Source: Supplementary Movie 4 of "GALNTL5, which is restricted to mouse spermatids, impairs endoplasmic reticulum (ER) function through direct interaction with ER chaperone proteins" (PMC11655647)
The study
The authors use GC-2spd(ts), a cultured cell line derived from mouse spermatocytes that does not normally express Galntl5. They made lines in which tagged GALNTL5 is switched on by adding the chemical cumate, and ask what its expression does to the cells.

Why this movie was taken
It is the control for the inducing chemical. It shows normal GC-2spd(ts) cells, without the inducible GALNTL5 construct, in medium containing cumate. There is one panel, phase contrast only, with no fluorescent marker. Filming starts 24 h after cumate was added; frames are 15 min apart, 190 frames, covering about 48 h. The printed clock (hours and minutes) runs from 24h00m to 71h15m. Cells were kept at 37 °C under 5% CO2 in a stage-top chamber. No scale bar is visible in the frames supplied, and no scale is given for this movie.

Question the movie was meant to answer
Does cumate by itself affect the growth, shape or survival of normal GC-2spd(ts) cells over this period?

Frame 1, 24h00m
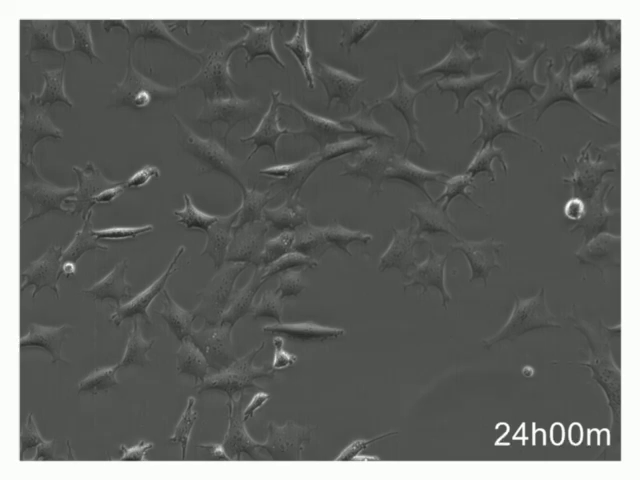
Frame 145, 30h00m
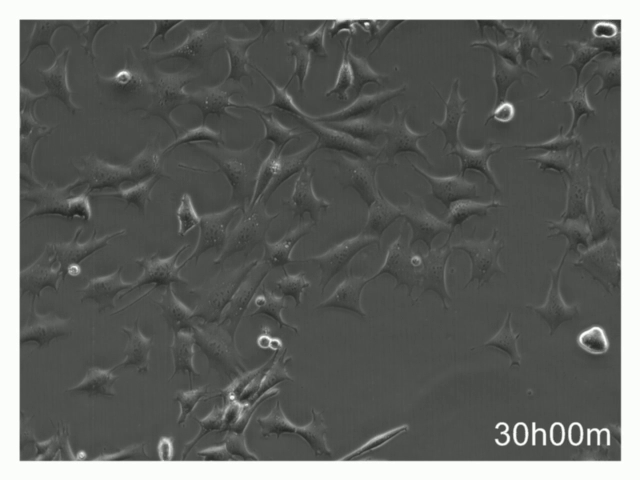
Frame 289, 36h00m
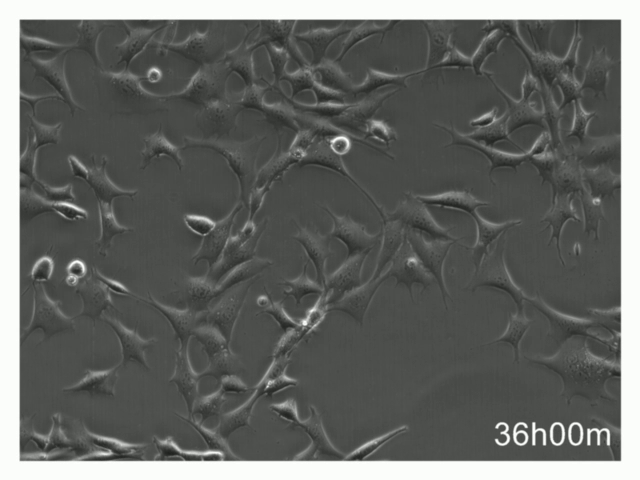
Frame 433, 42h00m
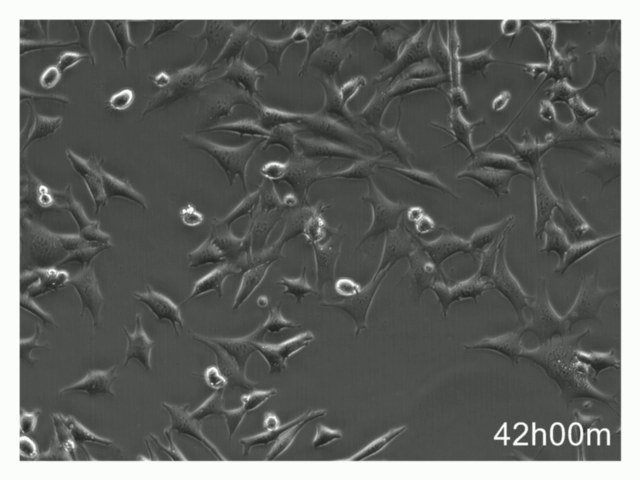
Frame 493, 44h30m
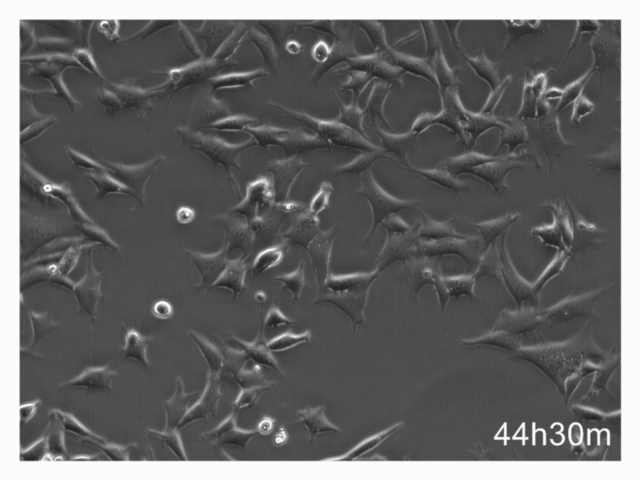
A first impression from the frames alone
Gradual loss of spreading over about 12 h precedes a failed division in one cell. Seen: the cell at this site is stellate and spread at 24h00m-25h15m and a small, thick, angular body by 26h30m. It stays compact through 28h-30h45m, is a thick bright wedge at 32h00m and a smooth oval resting against a flat granular neighbour at 34h45m-36h00m. It then rounds, pinches near 37h45m, its parts rejoin by 38h45m, and it never spreads again. Other cells here retract into spheres within about 15-60 min. Inference: slow de-adhesion may mark a cell already damaged or held in a long G2, so that poor spreading before mitosis forecasts failure. Work in other cells links poor adhesion to spindle and cytokinesis defects, but cause and consequence cannot be separated here.

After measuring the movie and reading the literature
A poorly spread cell rounds, pinches and dies
One small cell stayed compact for about eleven hours, then rounded, pinched into unequal pieces and later died; three of three such cells in this movie ended badly, but so did about seven of twenty well-spread cells, too few to say that poor spreading forecasts a failed division.

The proposed link between poor spreading and failed division cannot be tested properly here: there is no chromatin or adhesion marker, no untreated parental movie, and no blinded survey. What follows is one cell plus a small by-eye comparison.

The cell is real and can be followed without a gap. At 24h00 it is stellate. Between 25h30 and 25h45 it pulls in to a compact lozenge, then becomes a wedge and from 34h00 a smooth oval against a flat granular neighbour. Drift and repeated frames do not explain this. But the loss of spreading is a step: projected area falls by roughly 16% and then stays near 510-670 px to 36h15, with at most a few percent of slow decline. Outline and brightness change slowly.

The end needs correction too. At 37h00 two round bodies appear, but one is the neighbour, which cleaves at 38h30 and gives two spreading daughters. The target is the upper, smaller sphere. It elongates at 37h30 and becomes two unequal bodies at 37h45-38h00, which stay together. It flattens weakly at 40h45-41h15 and dies at about 55h45, when halo contrast drops from 164 to 93. Its sphere was about 235 px against 257-402 px for 16 others, with differing methods. Aborted mitosis and fragmentation of a detached cell cannot be told apart.

Does poor spreading forecast failure? In this movie 3 of 3 cells compact for over six hours and then rounding ended abnormally. About 7 of 20 cells spread until shortly before rounding did too. That gives p = 0.07, 0.16 without the index cell, or 0.30 with two Movie 1 cells. Against the link, one compact cell re-spread after more than six hours, and a small flat cell appeared to divide into two. In the no-cumate movie, 0 of 3 compact or thick cells followed showed the sequence. Another compact cell here had no clear outcome.

The best reading is an unhealthy, perhaps weakly attached cell among common abnormal divisions and deaths; the cause is inferred. The source paper uses the movie only to say cumate does not affect proliferation. That weak adhesion can make daughters fuse is established (PMC4571092; PMC3742740). Interphase cells also round after partial detachment (PMC10165398), and interphase shape can set division outcome elsewhere (PMC7619237). This movie adds one ambiguous case. A useful test would be a blinded lineage survey with a chromatin marker and an untreated parental control.

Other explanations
(a) Failed mitosis in a small cell, with cleavage regression or one daughter dying: about 0.45 as the immediate event. For: sphere, elongation, pinch within an hour. Against: small sphere, unequal bodies, one very bright; no chromatin marker.
(b) Interphase detachment and fragmentation, no mitosis: about 0.40 as the immediate event. For: bright body, later blebs, eventual death, small sphere. Against: the larger part survives about 18 h and partly re-attaches. Phase contrast cannot separate (a) from (b).
(c) Poor spreading before mitosis causes or predicts failure: about 0.15. For: 3/3 in this movie, and published adhesion work. Against: p = 0.07-0.30, a reversible compact cell here, Movie 1 cells, about 7/20 failures from spread cells.
(d) Prolonged G2 or DNA-damage arrest: about 0.08. No marker; the small sphere does not favour a G2-sized cell.
(e) Tracking error or artefact: under 0.05 for the pre-rounding track. Confusion with the neighbour that rounds at 37h00 is a real hazard, resolved frame by frame.
(f) Cumate toxicity: cannot be tested; no untreated movie of the same line.

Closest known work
Nearest: PMC4571092 (opened): fibroblasts on soft gel or in suspension fail cytokinesis, with furrowed daughters fusing. Same: weak adhesion, pinch, rejoining. Differs: imposed substrate, many cells, markers.
PMC3742740 (opened): alpha5-integrin loss gives tripolar or bipolar furrowing and daughters fusing; PKCepsilon loss gives fusion or death; ZO-1 loss gives failed cytokinesis. Same outcome; differs in being a perturbation.
PMC7619237 (opened): interphase morphology defines mode, symmetry and outcome of mitosis; there the predictor is elongation with absence of rounding, not compactness and failure.
PMC10165398 (opened): interphase cells round actively after partial de-adhesion, resembling mitotic rounding. Supports the non-mitotic rival; forced detachment over 15 min.
PMC6838936 and PMC13082645 (abstracts only): label-free or video tracking methods that could test the association.
Left as new: only that this sequence can occur spontaneously in one cumate-treated GC-2spd(ts) cell, with the division itself unproven.

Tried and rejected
First spread-area mask leaked into the granular neighbour after about 28h; a stricter mask failed on stellate frames; each is used only where its outline holds. A size script flooded to the frame edge and its sizes are discarded, and most comparison spread areas in that call failed too; sizes were redone with the border masked, but the redone target values merged with the neighbour or lost part of the halo, so the watershed value is quoted. I considered that the two bodies at 37h00 were daughters of the target; one is the neighbour. Automatic detection also picked up debris, clock text and repeats; dropped by eye. In Movie 1 only the first 36 of 140 detections were viewed, so no failure rate is quoted for it. My first wording, that poor spreading does not forecast failure, went further than 3 cells allow and is withdrawn.

